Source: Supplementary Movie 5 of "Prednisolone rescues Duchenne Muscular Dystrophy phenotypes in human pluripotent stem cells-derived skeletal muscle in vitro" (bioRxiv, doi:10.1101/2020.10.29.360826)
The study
The authors differentiate human iPSCs into muscle fibres in culture and compare lines with and without mutations in the dystrophin gene (DMD), testing fibre shape, contraction and calcium handling.

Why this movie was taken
It is an independent repeat of a calcium experiment, using a different dye. Left, TX1-COR, a patient line with the dystrophin reading frame restored by CRISPR-Cas9; right, TX1-UNC, the uncorrected patient line (point mutation in DMD intron 47). Both were given lentivirus for CheRiff, a blue-light-gated channel, and differentiated in parallel for 7 days. Colour shows BioTracker 609 calcium dye signal as change from baseline (ΔF/F), black through red and yellow to white, 0 to 25%. Widefield 470 nm pulses, 50 ms each, are given at 0.5 Hz and are said to be marked by cyan overlays; blue light can bleed into the dye channel. Acquired at 50 Hz, played at half speed; clock in seconds. No scale bar; the microscope field is about 4.6 mm wide, but any cropping is not stated.

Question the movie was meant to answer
How does calcium signal behave over time and space in each culture under pulsed blue light, and do the two lines differ?

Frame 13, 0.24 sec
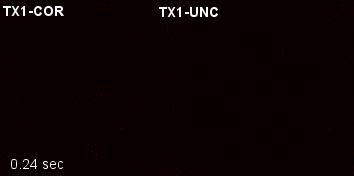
Both cultures are sheets of human myotubes, multinucleated muscle fibres formed over 7 days of differentiation from one patient's iPSCs. Their main intended difference is dystrophin, which links cortical actin to the membrane complex that anchors the fibre to its matrix: its reading frame is restored in TX1-COR, while TX1-UNC keeps the intronic mutation, which probably disrupts splicing.

In skeletal muscle generally, depolarisation is sensed by Cav1.1, which opens RyR1 on the sarcoplasmic reticulum; calcium floods the cytosol, and SERCA pumps it back within a fraction of a second to seconds, depending on maturity. Here CheRiff replaces the nerve: blue light opens this cation channel and depolarises the fibres that express it. The pulses, one every 2 seconds, therefore test whether each culture can release calcium, clear it before the next pulse, and repeat the cycle.

At 0.24 s both cultures sit at baseline. BioTracker 609 reports almost no calcium change in either, with no fibre standing out and no pulse marker showing; the blocky texture after brightening is compression. Because the signal is ΔF/F, this darkness means calcium has not departed from its starting level. It cannot show whether resting calcium is equal in the two lines, a relevant gap because raised resting calcium has been reported in some dystrophic muscle.

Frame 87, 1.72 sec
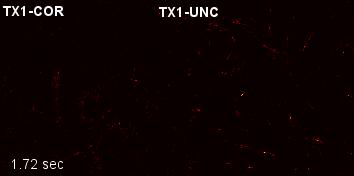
Small patches of both cultures are leaving calcium baseline one after another, probably through weak spontaneous activity and not a response to light. No pulse marker appears in the frames examined, and a shared CheRiff depolarisation should raise many expressing fibres together. Instead, dye signal first rises at scattered spots, mostly in TX1-UNC, by 0.74 s, and more join through 1.72 s. TX1-COR follows more weakly, with a streak that may be part of one myotube and a patchy cluster near the middle of its sheet.

Several TX1-UNC spots persist for about a second, too long for single calcium sparks, which last tens of milliseconds in mature muscle. Slow local release or membrane calcium entry could sustain them, but so could slight fibre movement, which shifts bright edges and creates false ΔF/F. The earlier, denser spots in TX1-UNC would fit leakier calcium handling without dystrophin, but one field cannot establish that. Most of each sheet remains near baseline.

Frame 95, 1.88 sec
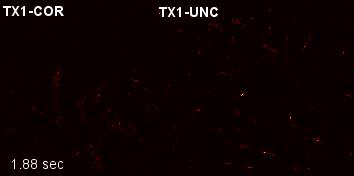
Neither culture has fired. Calcium signal creeps up slightly at sites already active, most clearly in TX1-COR, where the streak that may be one myotube holds its signal and parts of the patchy cluster beside it, plus a spot below, strengthen a little. The TX1-UNC spots mostly persist in place, and no pulse marker appears.

The lack of spread is informative. In skeletal myotubes generally, an action potential recruits release along the fibre within tens of milliseconds. Here the signal neither runs along a fibre nor jumps to neighbours over 0.16 s, so regenerative excitation is unlikely. Nor do most spots fall, as they should if SERCA were clearing a brief release. A slow local leak could do this, but so could fibre creep or dye drift away from the starting baseline. I would therefore soften the earlier "probably spontaneous activity", and the TX1-COR gains make the difference between lines less convincing.

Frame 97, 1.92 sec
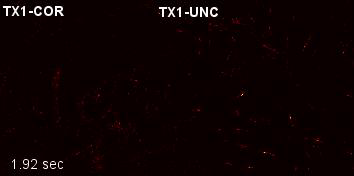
Both cultures hold almost the same calcium state over these 40 ms. The streak that may be one TX1-COR myotube and the brightest TX1-UNC spots keep their positions, with differences no larger than flicker and compression, so I would not read them as release or SERCA uptake. The one possible exception is an elongated site low in the TX1-COR cluster, which gains about 0.1% ΔF/F; this may be the first sign of a local rise, but it is too small to call yet.

In skeletal muscle generally, 40 ms is long enough for an action potential to trigger RyR1 release and for a fast dye to start rising along the fibre. No fibre does this along its length, which suggests that the sheets are still unstimulated, in keeping with no pulse marker in the frames examined. This remains a pre-stimulus baseline and says nothing yet about how well either line responds to CheRiff. The persistent spots still fit either a slow local calcium elevation or slight fibre displacement.

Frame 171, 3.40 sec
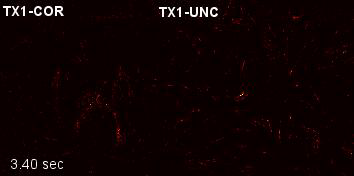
Two separate sites in TX1-COR now show slow, spontaneous rises in dye signal, while both sheets as a whole stay unexcited. Where part of the patchy cluster was faintly active, an elongated segment, probably one myotube, starts brightening near 1.9 s, peaks at about 2.5 s and has lost roughly half its gain by 3.40 s. A second, smaller site well away from the cluster starts near 2.1 s, also peaks around 2.5–2.8 s and is mostly gone by 3.40 s.

A burst of RyR1 release followed by slow SERCA uptake could give the fall, but a rise lasting about half a second is slow for release in one fibre. A weak pull that shifts both sites fits their overlapping time course as well. An arc of weaker spots beside the segment builds later, from about 2.4 s, and the long streak fades and then returns.

In TX1-UNC, a short streak appears by 2.42 s and persists, some older spots fade and others arise. With no pulse marker seen, this activity is probably spontaneous in both lines, and no clear difference emerges.

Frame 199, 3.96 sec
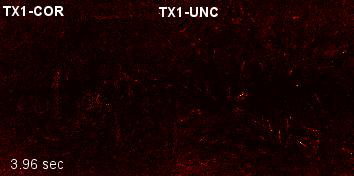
Both cultures change together for the first time: between 3.86 and 3.96 s a faint, grainy dye signal rises across most of TX1-COR and TX1-UNC, where earlier activity was local and staggered. Such synchrony suggests that the first blue pulse is arriving, though no pulse marker is visible here.

The rise need not yet be calcium. Blue-light bleed would lift both sheets at once, and would look strongest in ΔF/F where baseline dye is dim, which could explain why the rise favours the margins and leaves central TX1-UNC dark. CheRiff depolarisation opening RyR1 through Cav1.1 could also begin this fast. Bleed should vanish when the 50 ms pulse ends; released calcium should outlast it and follow fibres.

Beforehand, the TX1-COR arc fades over about half a second, especially in its limbs, compatible with SERCA uptake or fibre relaxation. One TX1-UNC streak appears by 3.78 s and persists, probably unrelated to the pulse.

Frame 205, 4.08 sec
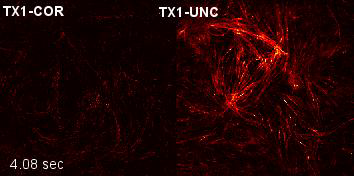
TX1-UNC has released calcium in response to light, while TX1-COR has barely responded so far. The pulse marker shows from 3.98 to 4.04 s, and when it clears at 4.06 s, TX1-UNC myotubes are bright along their length, in bundles that converge on two foci. They hold that signal at 4.08 s, as released calcium should and bleed should not. CheRiff depolarisation probably opened RyR1 through Cav1.1 within about 80 ms of light onset. Release is regional: surrounding fibres respond weakly, perhaps from uneven CheRiff expression, maturity or dye loading. The foci may be brightest because fibres overlap there or have begun to pull.

TX1-COR shows only a few faint fibre-like traces. Lower CheRiff expression, excitability or release could explain this, or a slower rise, so it is not yet a dystrophin effect. The marker hid which fibres rose first.

The grainy rise at 3.96 s preceded the marker and has faded, so it was probably bleed or compression, not calcium.

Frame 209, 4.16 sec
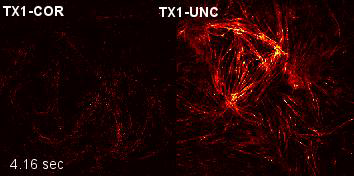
Calcium is still climbing in the TX1-UNC myotubes about 100 ms after the blue pulse marker cleared, so release is still outpacing SERCA uptake. Dye signal builds gradually at both foci, along the bundle arching into the upper one and in the fibres fanning between them. This continued rise in darkness excludes bleed. CheRiff closes within tens of milliseconds in other cells, so the rise probably reflects prolonged RyR1 release in immature fibres, perhaps with added dye lag.

The responding territory hardly expands: fibres already active brighten, as does a diffuse patch beside the upper focus, with no wave invading quiet neighbours. Dark gaps between fibres also sharpen, and thin bright lines run beside dark ones, so contraction is probably shifting fibres and adding to ΔF/F.

TX1-COR gains only faint, broken traces, clearest in one short streak. These could be weak release or slight movement; a strong delayed response has not appeared yet.

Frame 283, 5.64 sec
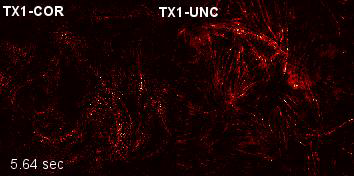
TX1-UNC myotubes are now clearing their released calcium, but too slowly to finish before the next pulse, due near 6 s. Dye signal stays near its peak to about 4.40 s, then falls steadily: fibres around the lower focus fade first, while the upper focus and arching bundle still keep over two fifths of their rise at 5.64 s. SERCA uptake probably now outpaces release, halving the signal in about one second. Immature pumps, continued leak or slow dye unbinding could prolong the fall; slower SERCA uptake is reported in dystrophic muscle of animal models (PMC5648780), but this cannot test it.

The diffuse patch beside the upper focus loses only about a quarter of its signal, and several sharp streaks barely fade. A slow calcium fall in the patch may therefore sit on a lasting offset, such as fibres not yet back in their resting positions.

TX1-COR does respond, but late: speckled signal builds along curved tracks until about 4.9 s, holds, then eases slightly. Many of these sites were active before the pulse. Slow calcium entry or release is possible, but the speckle and lack of filled fibres fit slight tissue movement equally well.

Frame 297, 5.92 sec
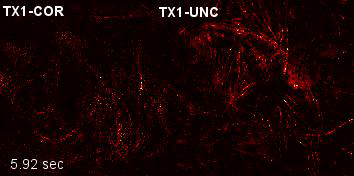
Both cultures are still recovering, and neither will be back at baseline when the next pulse arrives. In TX1-UNC, dye signal falls by about a fifth both in the fibres fanning between the foci and along the arching bundle, consistent with SERCA uptake outpacing leak at a similar rate in the two groups. The diffuse patch beside the upper focus falls by less than a tenth and the sharp streaks hardly change, so a lasting offset from fibre displacement probably still contributes there.

TX1-COR now fades more clearly than before: its speckled cluster and the patches at the far side of the sheet dim together, while the bright point on its long streak persists. A shared decline suggests a sheet-wide process linked to the first pulse, either slow calcium clearance or tissue relaxing after a weak pull; the speckle cannot separate them.

With no new pulse marker yet, this leftover signal becomes the starting level for the second pulse. If it is calcium, that response could add to it, or be smaller if stores have not refilled.

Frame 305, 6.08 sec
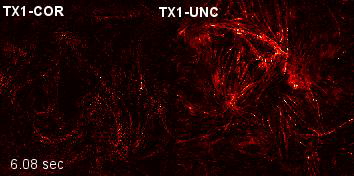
TX1-UNC myotubes release calcium again on the second blue pulse, but the rise is smaller than the first. The pulse marker begins at 5.98 s; once it is gone, at 6.06 s, the arching bundle, both foci and the fibres fanning between them are brighter than at 5.94 s, and they hold that signal at 6.08 s while a faint sheet-wide haze, probably residual bleed, fades. At this delay the bundle has risen less than half as far as after the first pulse and stands a little lower, although leftover calcium raised its starting level. Incompletely refilled stores, RyR1 inactivation or reduced CheRiff current could each limit it. The same fibres lead as before, suggesting stable differences in CheRiff expression, excitability or maturity.

TX1-COR shows no comparable rise: its speckled cluster and curved tracks stay weak. Strong signal at its exposed margins during the marker looks like bleed and suggests blue light reached this culture too, making absent illumination an unlikely explanation. Low CheRiff expression or weak coupling remains possible, and a slow response like the first could still follow.

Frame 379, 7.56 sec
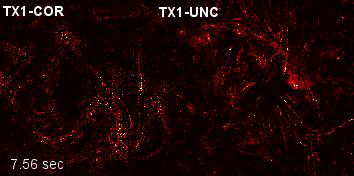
TX1-UNC myotubes go through a second, smaller release-and-clearance cycle, while TX1-COR repeats its slower response. In TX1-UNC, calcium signal climbs until about 6.25 s, peaking roughly a quarter to a third below the first response in the foci and bundle, and is falling by 6.6 s. By 7.56 s the lower focus keeps about a fifth of its peak rise, the fanning fibres and arching bundle about two fifths. SERCA uptake again overtakes release within half a second of the pulse, but clearance is incomplete. The diffuse patch rises with the pulse and falls again above a raised floor, so it carries pulsed calcium as well as a lasting offset; the sharpest streaks hardly cycle, which better fits displacement.

In TX1-COR, speckles along the curved tracks and central cluster strengthen by 6.32 s, plateau at about 6.6–7.1 s, then ease. Recurrence after both pulses suggests that light drives this change. The bright point on the long streak does the opposite at first, dipping near 6.25 s before recovering. Opposite changes at neighbouring points favour movement over a uniform calcium rise. If those fibres are contracting, they must have had a calcium rise that the dye reports poorly, so weak ΔF/F need not mean weak release.

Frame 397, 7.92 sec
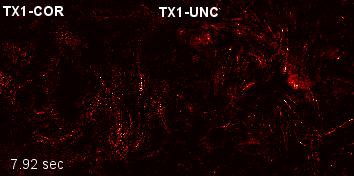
Both cultures are finishing recovery just before the third blue pulse, due near 7.98 s, and neither shows new release. In TX1-UNC, calcium signal continues to drain from the fibres fanning between the foci and from the lower focus, which is now almost dark, while the arching bundle keeps a weak, broken remnant. A slow tail is expected as calcium nears rest, because SERCA slows when less is left to pump. The diffuse patch beside the upper focus also dims slightly at its edges, so part of it may be slowly cleared calcium after all; the short streak beside the fanning fibres barely changes, which better fits displacement.

TX1-COR fades more noticeably: speckles thin out together in the central cluster, curved tracks and far-side patches, leaving the bright point on the long streak. The same late decline preceded the second pulse, so this slow cycle appears tied to stimulation. Relaxation after a weak pull or slow calcium clearance both still fit.

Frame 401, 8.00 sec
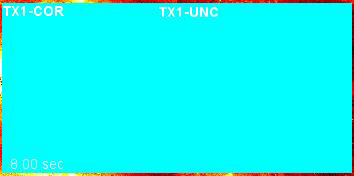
The third blue pulse is now driving both cultures, so CheRiff channels should be open and depolarising the fibres that express them, but the marker at 7.98 and 8.00 s hides any calcium release. Up to 7.92 s the TX1-UNC arching bundle, diffuse patch and streaks keep their weak remnants, and TX1-COR keeps its speckle, so the pulse meets incompletely recovered sheets.

At 7.94–7.96 s a faint, grainy signal lifts both sheets at once, as it did just before earlier markers. A matching haze also trailed those markers, and the exposed margins jump roughly tenfold only when the marker starts. The faint lift is therefore probably pulse light blurred into neighbouring frames by processing, and does not show that light began early. Cytosolic calcium is unlikely to rise so uniformly in both lines.

During the marker, the exposed TX1-COR margins are again strongly raised and those beside TX1-UNC less so. Bleed over dimmer baseline dye or uneven illumination could explain this, so it is not evidence of a stronger TX1-COR response.

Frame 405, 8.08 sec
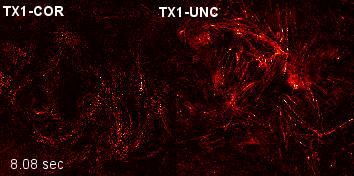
TX1-UNC myotubes have released calcium for a third time, so CheRiff excitation remains coupled to release at one pulse every 2 seconds. When the marker clears at 8.06 s, the arching bundle, both foci and fanning fibres, weak or nearly dark before the pulse, are bright again. They hold signal at 8.08 s while a haze across both sheets fades, as expected for released calcium outlasting bleed. The same fibres respond, so the regional pattern is stable, but at this delay they reach a lower level than after either earlier pulse. Stores refill enough to repeat release, perhaps not fully. Sharp lines beside dark gaps again suggest some fibre pull.

Most of the exposed margin loses most of its signal by 8.04 s, with the marker still on. That fast fall supports bleed there and suggests the marker outlasts the 50 ms light, so it is a poor clock for release latency.

TX1-COR shows only broken speckle along its familiar tracks and cluster, with no filled fibres. Its earlier responses built later, so this cannot yet be called a failure.

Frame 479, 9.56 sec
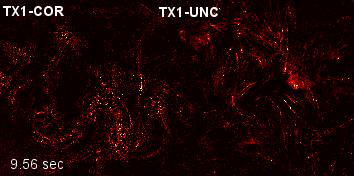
TX1-UNC myotubes run a third release-and-clearance cycle, while TX1-COR again responds later and without filled fibres. In TX1-UNC, calcium signal is highest near 8.25 s, already lower at 8.58 s, and by 9.56 s leaves broken traces in the arching bundle and less in the fanning fibres and lower focus. The peak is a little below the second and well below the first, but the step above the pre-pulse level is about the same as the second. The response therefore shrinks mainly after the first pulse and then nearly steadies, as if store refilling, RyR1 recovery or CheRiff current settled at a lower level; dye bleaching could add to the falling peak. A thin strand outside the main territory brightens and fades in step, so excitable fibres extend beyond it. The diffuse patch again rises and falls above a raised floor, while the sharpest streaks persist.

In TX1-COR, speckle builds to about 8.6–9.1 s, as TX1-UNC is falling, then thins. Three repeats make a link to light likely. Contraction normally lags calcium, so this delay favours movement somewhat, though slow calcium entry remains possible. The lines differ in this field, but unequal CheRiff expression or maturity could explain that without dystrophin.

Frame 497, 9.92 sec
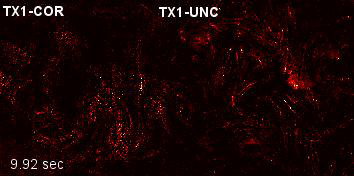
Both cultures are in the last part of recovery before the fourth pulse, due near 9.98 s, and neither shows new release. In TX1-UNC, the arching bundle loses a little more calcium signal and the fanning fibres stay nearly dark. This is a shallow tail, as expected if SERCA has already cleared most of the release. The brightest compact patch falls by only about a twentieth over 0.36 s and the short streaks beside it barely change. Because the patch brightened by roughly half with the last pulse and has since lost most of that gain, it does carry pulsed calcium; what remains now is the raised floor beneath it, from lasting fibre displacement or a stable local calcium elevation.

TX1-COR falls more visibly: speckle thins along the curved tracks, the central cluster and the far-side patches, while the bright point on the long streak holds. This late decline has now preceded three successive pulses, and bleaching or dye drift would not reset each cycle. It probably reflects relaxation after a weak pull or slow calcium clearance, which the speckle still cannot separate.

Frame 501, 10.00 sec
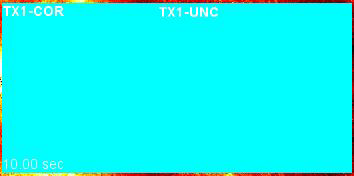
The fourth blue pulse is reaching both cultures, so CheRiff should be depolarising the fibres that express it, but the marker at 9.98 and 10.00 s hides whether calcium release has begun. Up to 9.92 s neither sheet fires on its own: TX1-UNC keeps its compact patch and weak arching-bundle remnant, and TX1-COR its thinned speckle. The pulse therefore again meets fibres whose dye signal has not fully returned to the starting level.

At 9.94–9.96 s a faint, grainy signal lifts both sheets, including areas of TX1-UNC that have barely responded. Release should favour the fibres that responded to the first three pulses, so this repeat of the earlier pattern again looks like a small share of pulse light blurred into the frames beside the marker; the margins brighten strongly only from 9.98 s. The stronger margins beside TX1-COR than TX1-UNC also recur and still say nothing reliable about calcium. Whether stores refilled enough for a fourth release can be judged only once the light and marker clear.

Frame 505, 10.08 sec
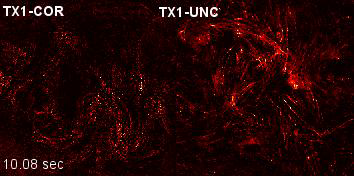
TX1-UNC myotubes release calcium for a fourth time, so their stores still refill enough between pulses to repeat release. Once the marker clears at 10.06 s, the arching bundle, both foci and the fanning fibres are raised again, and they hold that dye signal at 10.08 s while the haze across both sheets fades, as residual bleed should. Their level at this delay is the lowest of the four, about a third below the first in the bundle. The thin outlying strand is also lit already, so it fires with the main territory and is not recruited late by a spreading wave. Because widefield light can depolarise each expressing fibre along its whole length, this synchrony does not show whether action potentials propagate.

Dystrophin is not itself part of the Cav1.1–RyR1 coupling machinery, so repeated release in the uncorrected line is not surprising. The short streaks stay sharp beside dark gaps, again compatible with displacement.

TX1-COR shows only its usual broken speckle along curved tracks and in the central cluster. This matches its earlier cycles, in which signal built later, so its fourth response cannot yet be judged.

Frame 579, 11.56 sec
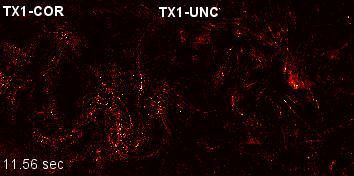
TX1-UNC myotubes complete a fourth release-and-clearance cycle, with a lower peak and less residual signal than after the first. Dye signal is highest near 10.25 s, about two fifths below the first peak in the bundle and foci, already lower by 10.58 s, and by 11.56 s has almost left the arching bundle, fanning fibres and outlying strand. The smaller residue mainly follows a smaller release, although the fraction left in the bundle has also fallen; faster SERCA clearance, or bleaching that lowers ΔF/F, could account for that.

The lower focus separates two components: its radiating fibres darken while one short streak stays partly lit. The compact patch rises again with the pulse and falls back to its raised floor, and the sharpest streaks hardly change. That floor and those streaks are better explained by displacement or a stable local calcium elevation than by the pulsed release.

TX1-COR speckle again builds late, to about 10.6–11.1 s, then eases. Meanwhile the bright point on its long streak dims to a low near 10.9 s and recovers by 11.56 s, out of step with the cluster. Such opposite changes strengthen the case for light-driven movement, and without filled fibres there is no clear calcium transient whose clearance can be compared with TX1-UNC.

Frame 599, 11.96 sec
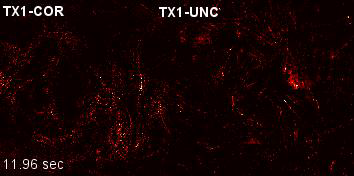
Both cultures are ending their fourth recovery, and neither shows new release by 11.96 s. In TX1-COR, dye signal eases gradually along the curved tracks and central cluster to 11.92 s, while the bright point on the long streak stays. This fourth late decline again fits relaxation after a weak pull or slow calcium clearance. At 11.96 s the speckle looks thinner still, but signal drops in the same step almost everywhere, including the TX1-UNC patch that had been steady. This is probably an edge effect of processing at the end of the record, and I would not infer a sudden burst of SERCA uptake.

TX1-UNC fibres have little calcium left to clear: only broken traces remain in the arching bundle, now level since 11.56 s, while the compact patch and short streaks persist.

The grainy rise seen at 3.96, 7.96 and 9.96 s is absent at 11.96 s. If that rise is pulse light blurred into nearby frames, its absence suggests that no lit frame follows within this record.

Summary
CheRiff stands in for the nerve: blue light depolarises myotubes, and probably through Cav1.1 and RyR1 the sarcoplasmic reticulum releases calcium, which SERCA pumps back. Until 3.9 s both sheets stayed mostly at baseline, with staggered local spots and two slow, probably spontaneous rises in TX1-COR (1.9–3.4 s).

Pulse markers began at 3.98, 5.98, 7.98 and 9.98 s. After each, the same TX1-UNC fibres were raised: an arching bundle, two foci, fibres fanning between them, and an outlying strand. Signal peaked about 0.25–0.45 s after marker onset, then halved in roughly 0.7–1.1 s in the main fibres. The peak fell by about two fifths from first to fourth response, and the step above the pre-pulse level roughly halved after the first, then nearly steadied. Recovery was incomplete before each following pulse, with less residue in later cycles. TX1-COR showed weaker, speckled signal on curved tracks, peaking about 0.6–1.1 s after each pulse and easing before the next; its peaks did not shrink. The movie ends without a fifth pulse.

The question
This movie answers partly. TX1-UNC calcium signal rises regionally, in register with each pulse, along stable fibres (4.08, 6.08, 8.08, 10.08 s). TX1-COR signal is speckled and later, without filled fibres. The fields clearly differ, in the direction of the larger calcium responses the authors report for dystrophin-deficient fibres.

The movie does not show that dystrophin causes this. In the authors' companion recording with another dye, TX1-COR fibres did fill promptly after the first pulse, more weakly than TX1-UNC, so the missing prompt response here is not a fixed property of the corrected line. There is one field per line; CheRiff expression, maturity and dye loading are not shown; ΔF/F hides resting calcium; and the marker, bleed and movement obscure onset and amplitude. Clearance cannot be compared.

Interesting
First, the TX1-UNC response shrinks after the first pulse and then nearly steadies. Incomplete store refilling, RyR1 inactivation or bleaching could cause this, as could CheRiff, whose current sags during light in other cells (PMC10558203). The decline is certain, its cause is not. Varying pulse spacing, a caffeine test of store content and a light-only bleaching control would separate these.

Second, TX1-COR repeats a late response, while a bright point on its long streak dips as its neighbours rise (6.25, 10.9 s). I am confident it follows light and favour movement; similar speckle builds up in TX1-UNC in the companion recording. Contraction with a poorly reported calcium rise would fit. Blocking myosin and adding a calcium-insensitive reference dye would test this; a CheRiff-negative culture would control for light itself.

Third, a compact TX1-UNC patch pulses with each stimulus above a floor that never clears, while the sharpest streaks beside it hardly cycle (11.96 s). The floor could be sustained local calcium, perhaps from leak or membrane damage, or displaced tissue; the streaks look more like displacement. Confidence is low. Ratiometric dye and a membrane-damage marker would help.

